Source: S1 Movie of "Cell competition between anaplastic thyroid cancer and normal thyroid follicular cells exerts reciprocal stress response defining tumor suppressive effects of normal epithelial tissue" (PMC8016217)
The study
The authors grow small clusters of a human anaplastic thyroid cancer line (ACT1), add spontaneously immortalized normal human thyroid follicular epithelial cells (NTECs) around them, and examine how the two cell types affect each other.

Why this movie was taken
It is part of the live-cell description of the co-culture. ACT1 cells were labelled with Qtracker 655 (red), a label loaded into the cells before co-culture, and incubated for 3 days before unlabelled NTECs were added. Filming began 48 h after NTEC addition. Single panel: phase contrast (grey) with red fluorescence overlaid; red marks ACT1 cells, and NTECs carry no colour. No drug or irradiation is mentioned. The methods give a x10 objective and one image every 5 min; the caption gives about 58 h of observation. A small image counter, date and elapsed time are printed at lower right, partly hard to read. No scale bar is visible. Many file frames are repeats.

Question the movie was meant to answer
How do the labelled and unlabelled cells look and behave over time in co-culture, and does this depend on cell type or position?

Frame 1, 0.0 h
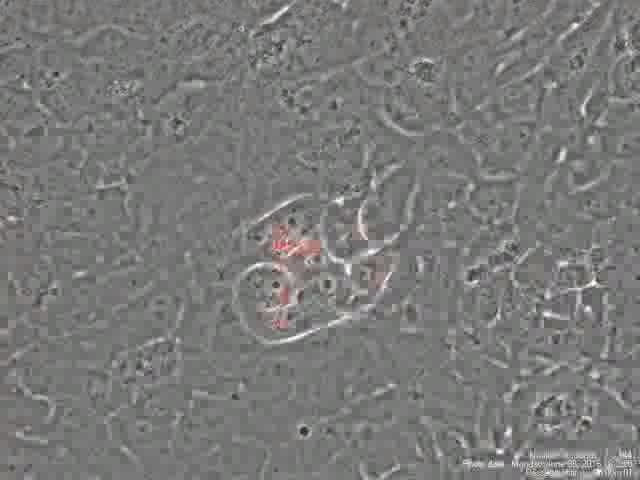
The system is a small island of anaplastic thyroid cancer cells (ACT1) hemmed in by normal thyroid follicular epithelial cells (NTECs). In the gland, follicular cells form a polarized, junction-coupled layer around a lumen; on a dish, such cells typically spread into a flat sheet and slow their movement and division as they crowd. Anaplastic cells have largely lost that differentiation and restraint. The co-culture asks whether contact with normal neighbours changes the cancer cells, or the reverse, and whether a cell's fate depends on being at the island's edge or inside it.

Two days after NTEC addition, the ACT1 cells form a compact group of several cells, judging from the scattered dark nucleoli, with a smooth, bright phase boundary suggesting a thick, rounded edge under tension or compression. Around them, thin, low-contrast unlabelled cells with granular centres lie close on all sides, consistent with a nearly confluent NTEC sheet. Qtracker sits in patches, as expected for dots held in vesicles. In other cells such dots pass equally or unequally to daughters (PMC3742022), so a weakly labelled cell could still be ACT1; Qtracker vesicles can also pass between cultured epithelial cells (PMC3124493), so label is strong but not absolute proof of identity. Rounded profiles inside the island could be overlapping cells, large vacuoles or one cell enclosed by another; a single frame cannot tell.

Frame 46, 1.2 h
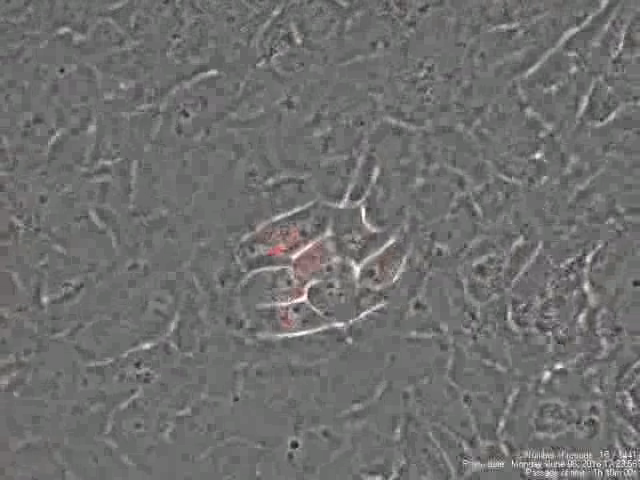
The ACT1 island holds its position but reshapes from within, its cells shifting against one another rather than migrating out. The rounded profiles give way to angular cells meeting along bright, nearly straight borders, most clearly from about 0.6 h. One border now separates the upper-left Qtracker patch from the central one, so these probably lie in different cells. That favours closely packed or overlapping neighbours over vacuoles for most of those profiles. Bright borders suggest thick cell edges or narrow clefts; phase contrast cannot show whether adhesive junctions lie there.

The margin also remodels. The rounded lower-left edge loses its bright rim, consistent with local flattening, while the broad outline at the upper right fades and a narrow process projects from the top into the NTEC area. Actin-driven protrusion or a tail left by retraction could explain it, and its owner is uncertain. NTEC outlines shift modestly; no division or death is evident in the island.

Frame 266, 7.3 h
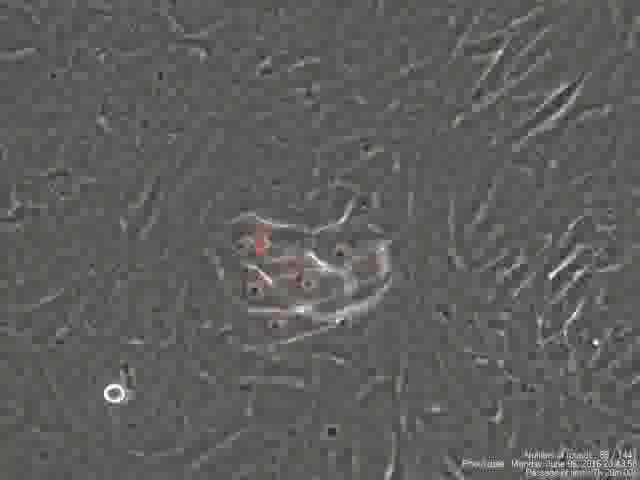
The ACT1 island stays cohesive and in place, its footprint changing little over six hours while its cells keep exchanging borders. That fits cells whose motility is spent on rearrangement, perhaps because neighbours or mutual adhesion confine them, though no NTEC-free comparison tests this. On the left, Qtracker patches settle into a stack of flattened, elongated cells divided by nearly parallel borders, so label is shared among several cells. On the right, faintly labelled cells draw into a smooth, thick-rimmed arc from about 4.3 h, probably through cortical tension or crowding. The upper process shortens, is replaced by a rounded contour at 5.3 to 6.3 h, then a short process reappears, suggesting reversible edge activity rather than invasion. A small refractile ring sits where borders meet in the lower part of the island from about 3.6 to 5.8 h, possibly a fluid pocket or a trapped fragment.

Among the surrounding NTECs, thin outlines shift above the island around 4.0 to 4.4 h without rounding up brightly or splitting. Well away from the island, an unlabelled cell becomes granular and bleb-like at 6.7 h, shrinks by 7.0 h and is a small bright ring by 7.3 h. That blebbing followed by condensation looks like apoptosis rather than mitotic rounding. No ACT1 division is clear.

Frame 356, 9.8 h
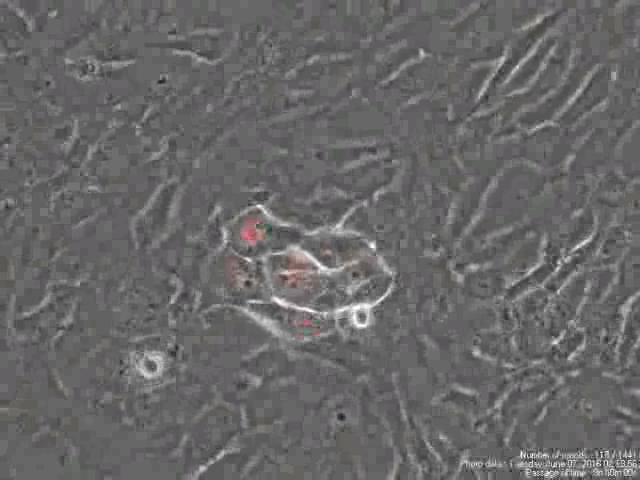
The ACT1 island stays cohesive but repacks again, so the stacked arrangement at 7.3 h was only transient. From about 9.0 h, a border appears between the left and central Qtracker-bearing cells, and by 9.8 h the central cell is outlined and the upper-left one is rounder, consistent with local cortical contraction or changing overlap. On the right, the thick rim gives way to a thinner, continuous contour, as if those cells had spread out. The lower labelled cell looks tapered, and the top process lengthens again.

A cell at the lower-right margin probably dies: a granular, bleb-like cluster at 7.4 to 7.8 h becomes a small bright sphere by about 8.1 h and stays undivided to 9.8 h. It repeats, at the island's border, the sequence seen far away at 6.7 to 7.3 h. It shows no clear Qtracker, so it is probably an NTEC, though weakly labelled ACT1 remains possible. The distant ring never divides; it drifts, dims and turns granular by 9.6 h, as a dead cell would.

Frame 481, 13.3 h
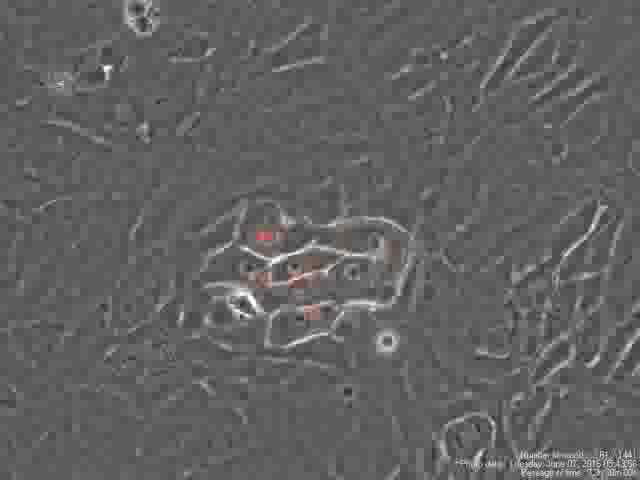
The ACT1 island keeps its cohesion and spreads slightly while its cells trade contacts. The upright border between the left and central Qtracker-bearing cells persists to 12.7 h, then gives way by 13.3 h to long, nearly parallel borders along the island. This resembles neighbour exchange, though overlapping cells sliding past one another would look similar.

The lower margin changes most. A smooth inward arc forms beside the lower labelled cell at 10.4 to 11.0 h, and that cell then broadens from a taper into a lobe. Tension along a margin anchored at its ends, or pressure from an adjoining NTEC, could curve the edge this way. In that pocket, an apparently unlabelled cell becomes compact and refractile at 12.8 h and breaks into dark and bright blebs by 13.2 h, so it is probably dying rather than rounding for mitosis.

The small sphere separates from the margin, supporting a dead cell or debris. Meanwhile NTECs divide. Above the island two joined bodies stand at 12.3 to 12.4 h and flatten within about half an hour; farther up and to the right a cell rounds at 12.6 h, is two bodies with a bright junction at 12.8 h, and flattens by 13.3 h. So death beside the island and division around it run together. No ACT1 division is clear.

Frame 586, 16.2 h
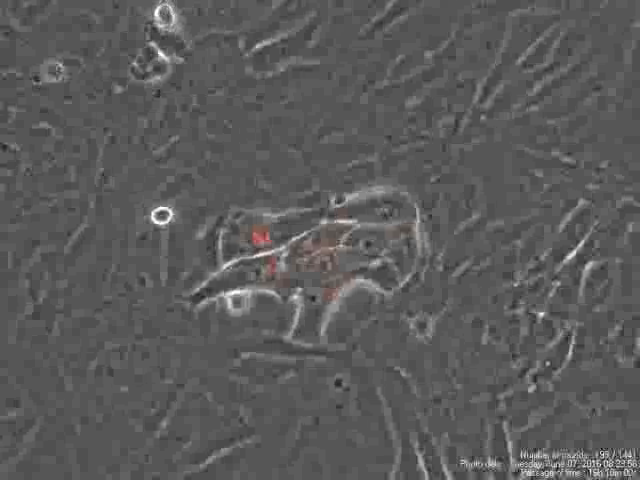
The lower labelled ACT1 cell now appears to be pulling back into the island while still anchored below. The lobe narrows from both sides into a stalk with a splayed foot, and its Qtracker vesicles shift from mid-lobe to the stalk's top. Deep concave arcs flank it, the right one forming mostly by 14.3 h. In cultured single cells such arcs reflect tension in a contractile edge strung between adhesions, balanced against cortical tension (PMC8391736), but NTECs pushing into the pockets could produce them too.

The rest of the island stays cohesive. Its parallel borders resolve into one long, continuous border from a pointed lower-left tip, separating the strongly labelled upper cell from the central ones. It holds from 14.7 h, so repacking has slowed here.

The blebbing cell in the left pocket condenses to a small sphere by 13.6 to 13.8 h and never divides, completing an apoptosis-like sequence. Left of the island, a second unlabelled cell goes the same way: a granular, bleb-like body at 14.2 h contracts to a refractile spindle by 14.6 h and a compact, bright ring by about 15.3 h. Neither carries clear Qtracker, so both are probably NTECs. No ACT1 division is clear.

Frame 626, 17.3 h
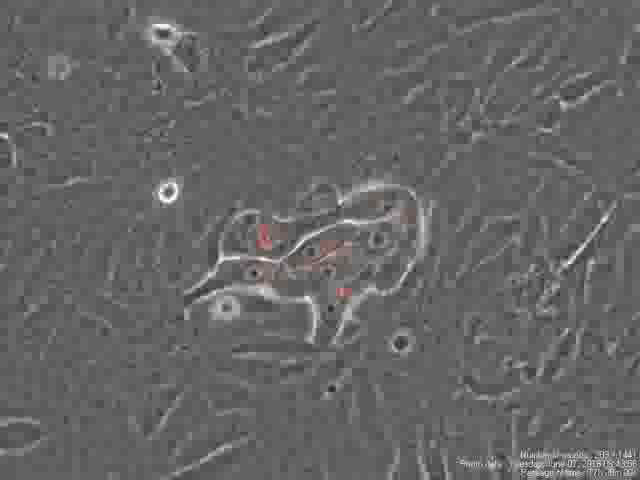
The ACT1 island is repacking again, so the slowdown I inferred at 16.2 h was temporary. Its long internal border first sags below the upper-left Qtracker-bearing cell, then sharpens into a kink by 16.9 h as that cell becomes a more rounded lobe. Cells beneath the border appear to widen toward the left tip. Uneven cortical tension or changing overlap could produce this. Several dark-centred profiles, probably nuclei with nucleoli, suggest at least five cells.

The lower stalk persists and narrows slightly, while the deep arc to its right becomes a shallower shoulder; tension may have relaxed there as those cells spread. A small dome appears on the upper margin at 17.3 h, but its owner is unclear.

Nearby NTECs probably divide: a cell up and to the right of the island rounds by 16.6 h, becomes two bright bodies at 16.9 h and flattens by 17.3 h. Another pair above the island appears at 16.6 h and soon flattens. No ACT1 division is clear.

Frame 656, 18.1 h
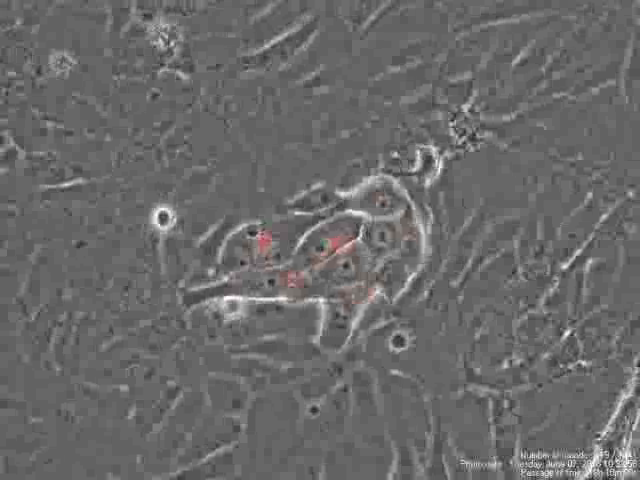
The ACT1 island is still trading internal contacts while tension along its lower edge appears to rise. The bowed margin between the left tip and the stalk straightens by 18.0 h, as a contractile edge held at both ends would. The kinked border below the upper-left Qtracker-bearing cell fades to a faint, straighter line, while a short cross-border develops at the right of the central labelled cell, outlining a lens-shaped cell by 18.0 h. Cells sliding over one another could produce both changes as readily as true neighbour exchange. The upper dome flattens into narrow parallel edges, so it was transient.

Beside the upper-right margin, an apparently unlabelled cell turns granular at 17.7 h, blebs at 17.8 h and shrinks to a curled, bright edge by 18.1 h. A second granular body appears farther out only at 18.1 h, where nothing was blebbing at 18.0 h, so it is probably a separate NTEC starting to die rather than a sister from a division. A distant ring-shaped cell also becomes granular, probably degenerating. No ACT1 division is clear.

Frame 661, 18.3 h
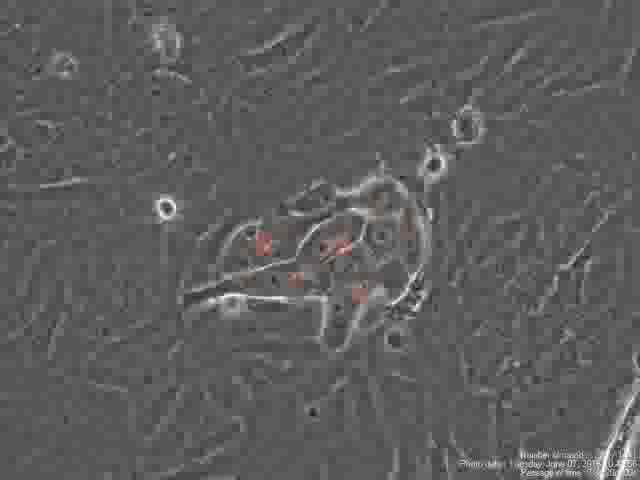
The ACT1 island holds its footprint while its internal contacts shift again within about ten minutes. The border below the upper-left Qtracker-bearing cell, which I described as fading, sharpens into a line running from the left tip into the arched upper edge of the central labelled cell. That edge may be thickening under cortical tension, or one cell may be sliding over another. The lower margin stays straight, and the stalk's splayed foot now looks narrower and blunt-ended, consistent with weakening anchorage.

Beside the upper-right margin, the curled edge rounds into a small, refractile ring, and the granular body farther out draws into a coarser ring. Neither has spread, and each has blebbed and then begun to condense, so two neighbouring NTECs are probably dying in turn.

A new granular, bleb-like cluster appears at the lower-right margin, resembling the one at 7.8 h. It makes three unlabelled cells around the island that have begun to bleb within about 40 minutes. It carries no clear Qtracker, though a weakly labelled ACT1 cell is not excluded. No ACT1 division is clear.

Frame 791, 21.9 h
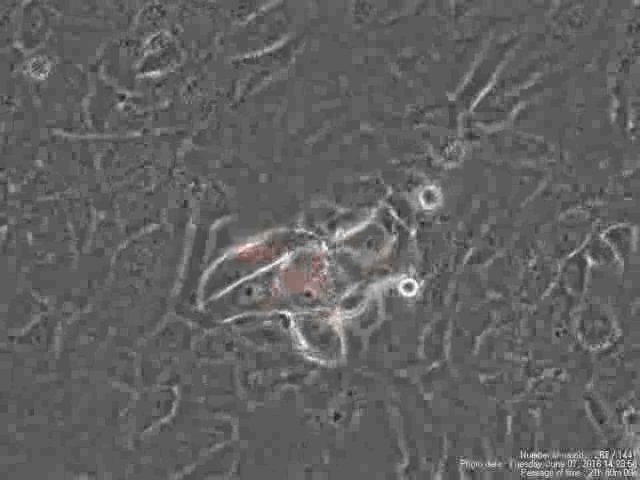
The ACT1 island draws in at its lower-right side and becomes more overlapped. The central cells form a neat polygonal pair at 20.1 h, but their borders bow inward by 20.7 h as the lower-right margin retracts into a thick-rimmed arc, consistent with contraction or overlapping edges. By 21.9 h the central labelled cell has a granular, beaded edge and its Qtracker looks broader and diffuse. It may be ruffling, sliding across neighbours or beginning to bleb, although compression limits the label reading. The lower stalk does not detach, despite my suspicion of weakening anchorage, and rounds into a broader lobe.

All three blebbing neighbours end as small, similar, undivided spheres: the two at the upper right by 18.6 h and the lower-right one by about 18.9 h, so they probably died. The outer sphere is gone by 20.7 h, leaving NTEC processes that fan out from its place; it may have detached or broken up. A small ringed body, perhaps debris or a dying cell, sits from about 18.6 h in the corner between stalk and margin. The ring left of the island turns granular and disperses, supporting degeneration.

NTECs probably divide: bright pairs appear above and to the left of the island at 20.7 h and far to its right at 21.4 h, then flatten. No ACT1 division is clear.

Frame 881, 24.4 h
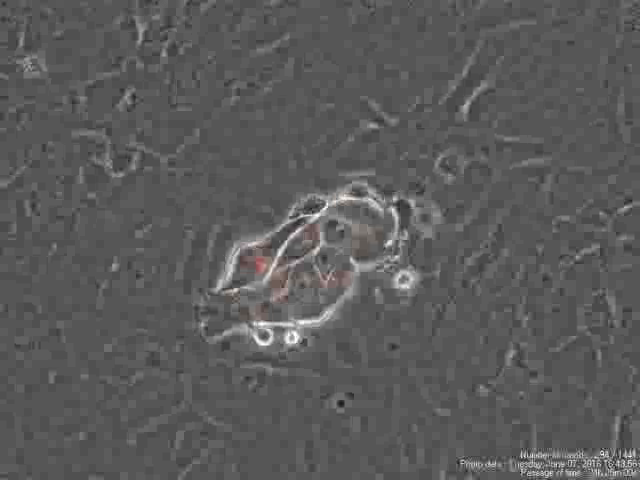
The ACT1 island compacts as the lower labelled cell finally gives up its anchorage. Its lobe turns angular at 22.2 h, shrinks within about a quarter of an hour to a rounded, Qtracker-bearing bump, then flattens into a smooth, thick-rimmed margin by 23.9 h. Fast withdrawal followed by slower smoothing fits release of adhesions under actomyosin tension, then cohesion drawing the cell in. The right end follows: its angular outline and the process reaching the marginal sphere pull back into a rounded arc between 23.5 and 23.9 h.

Inside, borders form a clearer polygonal mosaic with three-way meeting points, and label is shared among several cells. The central cell's beaded edge at 21.9 h was therefore more likely sliding or ruffling than the start of death.

Two small spheres form at the lower margin. The first appears as a bright, irregular body in the corner beside the lobe at 22.2 to 22.4 h, just as the lobe withdraws, and is round by 22.7 h. The second begins as a beaded strip along the margin at 23.3 h, becomes an oval by 23.8 h and a ring by 24.2 h. Neither carries clear Qtracker, so dying NTECs at the border are likelier than pieces of ACT1, though retraction fragments remain possible. The inner upper-right ring turns granular and fades, supporting degeneration. No ACT1 division is clear.

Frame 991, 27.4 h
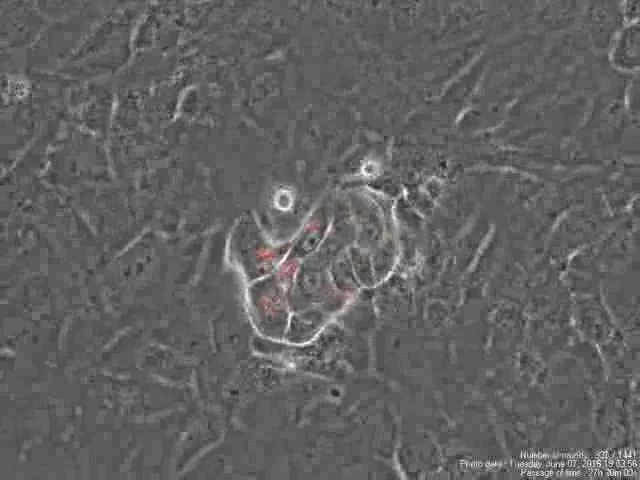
The ACT1 island rounds up and then re-spreads, while small cells at its border appear to die. The left tip withdraws by 24.9 h, leaving two Qtracker-bearing lobes whose notch smooths out by 25.9 h, as adhesion release followed by cohesion would produce. The indentation on the right also opens out by about 26.4 h, consistent with cells flattening there. The upper-left labelled cell then extends a pointed horn above a concave edge, a local protrusion or an anchored corner under tension. By 27.4 h overlapping profiles reappear on the right and a cross-border meets the lower margin, so sliding continues.

Along the upper margin, two flattened profiles round into refractile spheres between 24.9 and 25.4 h and then stand clear of the edge. Neither divides over two hours or carries clear Qtracker, so dying NTECs are likelier than mitosis, though weakly labelled ACT1 cells remain possible. The lower spheres and the long-lived right-hand one give way to granular remnants, supporting degeneration. No ACT1 division is clear.

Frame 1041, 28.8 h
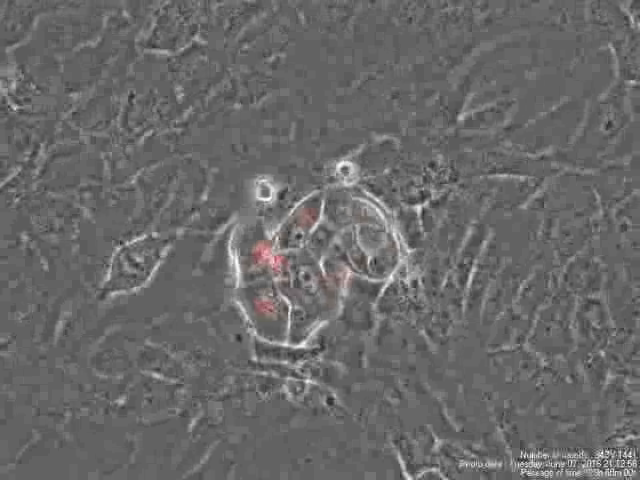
The ACT1 island closes the notch in its upper margin as its cells slide together. The concave edge beside the upper-left horn narrows to a V by about 28.1 h and then to a cleft, while the neighbouring nucleated, labelled cell swells from a thin wedge into a convex lobe. Spreading of that cell, or contraction across the notch, would do this. The two Qtracker patches at the notch base converge, suggesting their cells are drawn together or overlap; their brighter signal could be vesicle clustering or compression, not new label. The cross-border near the left margin fades, whereas the one reaching the lower margin persists and kinks. On the right, a doubled rim appears by 28.3 h, so those cells probably overlap.

Both spheres shift but stay undivided, further weakening mitosis. Left of the island, an unlabelled cell, probably an NTEC, abruptly gains a diamond outline by 28.6 h, consistent with retraction or thickening; its fate is open. No ACT1 division is clear.

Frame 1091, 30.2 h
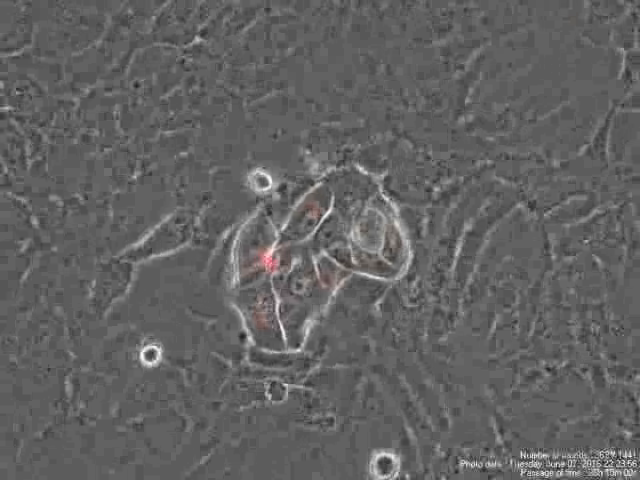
The ACT1 island is pulling its lower end taut while NTECs around it divide and die. The rounded lower lobe becomes a trapezoid by about 29.7 h, with a flat base and slightly concave right flank, as contractile edges held at two anchored corners would produce. The border dividing the lobe lengthens upward toward the Qtracker cluster. There the two patches merge and borders radiate out, so several cells may now meet or overlap. On the right, a rounded profile lies within a darker, faintly labelled pocket; it could be an overlapping cell, an enclosed cell or a vacuole.

The diamond-shaped cell's fate now looks clear: it pinches at 29.3 to 29.5 h, then draws out into two flattening bodies, probably an NTEC division without full rounding. A distant cell does much the same. Two unlabelled bodies, one lower left of the island and one farther below, turn granular or bleb-like by 29.5 h and condense into smooth rings within about half an hour, suggesting death. One upper sphere disperses, supporting degeneration. No ACT1 division is clear.

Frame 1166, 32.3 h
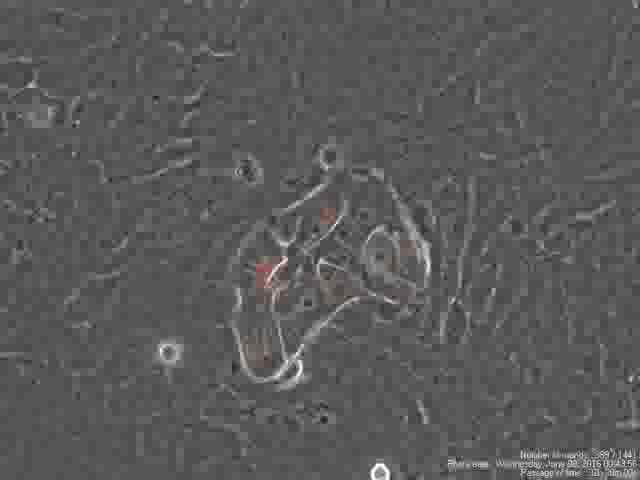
The ACT1 island spreads, stretching out at its lower end and settling into a crescent that covers roughly one and a half times the ground it held at 26.4 h. The lower lobe loses its trapezoid corners by about 31.2 h and rounds off, while the left Qtracker-bearing cell lengthens downward. Its lower-right flank smooths into one long concave arc, as a contractile edge suspended between the lower tip and right end would form. The right end opens from a thick-rimmed arc into a flatter point, probably by spreading.

Inside, a nearly continuous lengthwise border at 30.9 to 31.2 h breaks up by 31.9 h into a small cup and an oblique edge beside the Qtracker cluster, so sliding continues. The rounded profile on the right persists throughout, making brief overlap less likely but not separating an enclosed or overlying cell from a vacuole.

At the lower tip, a granular body appears at 31.9 h and gives way to a curled rim by 32.3 h: a dying cell, debris or a folded edge. The remaining upper-left sphere turns granular and dims but keeps its round outline, and a faint ring is visible again at the upper margin, so these bodies may be moving out of focus as well as degenerating. No ACT1 division is clear.

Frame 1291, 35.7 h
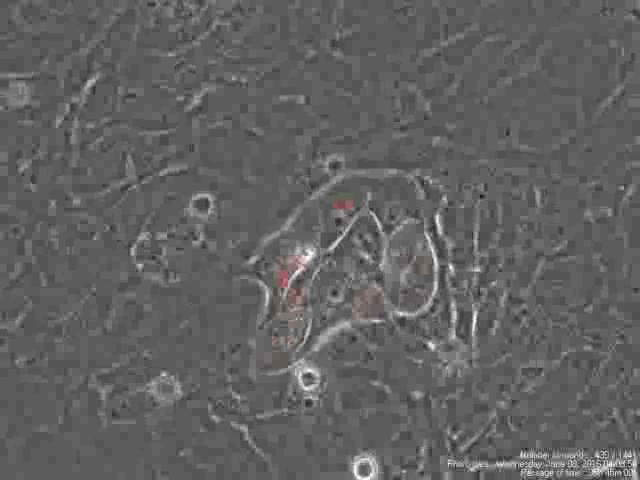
Small cells are dying along and within the ACT1 island's border while the island itself keeps remodelling. At the lower-right margin, a bleb-like cluster appears at 33.4 h, condenses into a bright sphere by 34.0 h and turns granular by 34.8 h. A similar body in the cleft beside the Qtracker cluster condenses over the same period and stays lodged there, and the curled rim at the lower tip becomes a sphere, favouring a dying cell over a folded edge. Rapid blebbing then condensation resembles apoptosis, but none carries clear Qtracker, so trapped NTECs and weakly labelled ACT1 cells both remain possible.

The rounded profile on the right expands into a large oval with a granular interior and faint label, making a spreading or overlying cell likelier than a vacuole. The left flank caves in from about 34.0 h below a pointed corner, probably through edge tension. Nearby, an unlabelled cell contracts to a polygon at 35.1 h and is granular and bleb-like by 35.7 h, the opening of the same sequence.

The upper-left body persists as a smooth, undivided ring from 33.4 h, so its earlier dimming was not dispersal. No ACT1 division is clear.

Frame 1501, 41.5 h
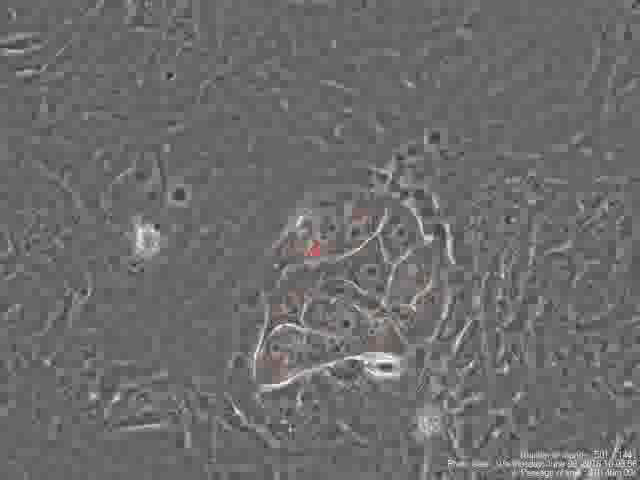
The ACT1 island spreads back into a flatter, polygonal mosaic. The large oval on the right lengthens by 37.7 h, loses its closed outline around 38.6 to 39.6 h, and by 41.5 h branching borders occupy its place. An overlying or rounded cell flattening in among its neighbours would do this, further weakening the vacuole reading. The caved-in left flank fills out while the lower arc straightens toward a pointed corner, consistent with the lower-left cell spreading and the edge tightening. Qtracker remains shared among several cells, and many nuclei are visible. No ACT1 division is clear.

An NTEC divides right beside the island: against its lower-left margin an unlabelled cell rounds at 37.9 h, is two bodies by 38.2 h and flattens by about 39 h. Contact with ACT1 cells therefore does not block NTEC division outright.

Death continues too. The granular cell left of the island contracts to a spindle by 36.2 h and a bright, undivided oval by 38 h, then turns granular at 41.5 h. The sphere lodged in the cleft persists as it comes to lie at the upper-left margin, like a corpse held among the cells. The two spheres below the island become granular. At the lower-right margin another apparently unlabelled body blebs at 40.5 to 40.9 h and contracts into a refractile lens by 41.5 h, probably also dying.

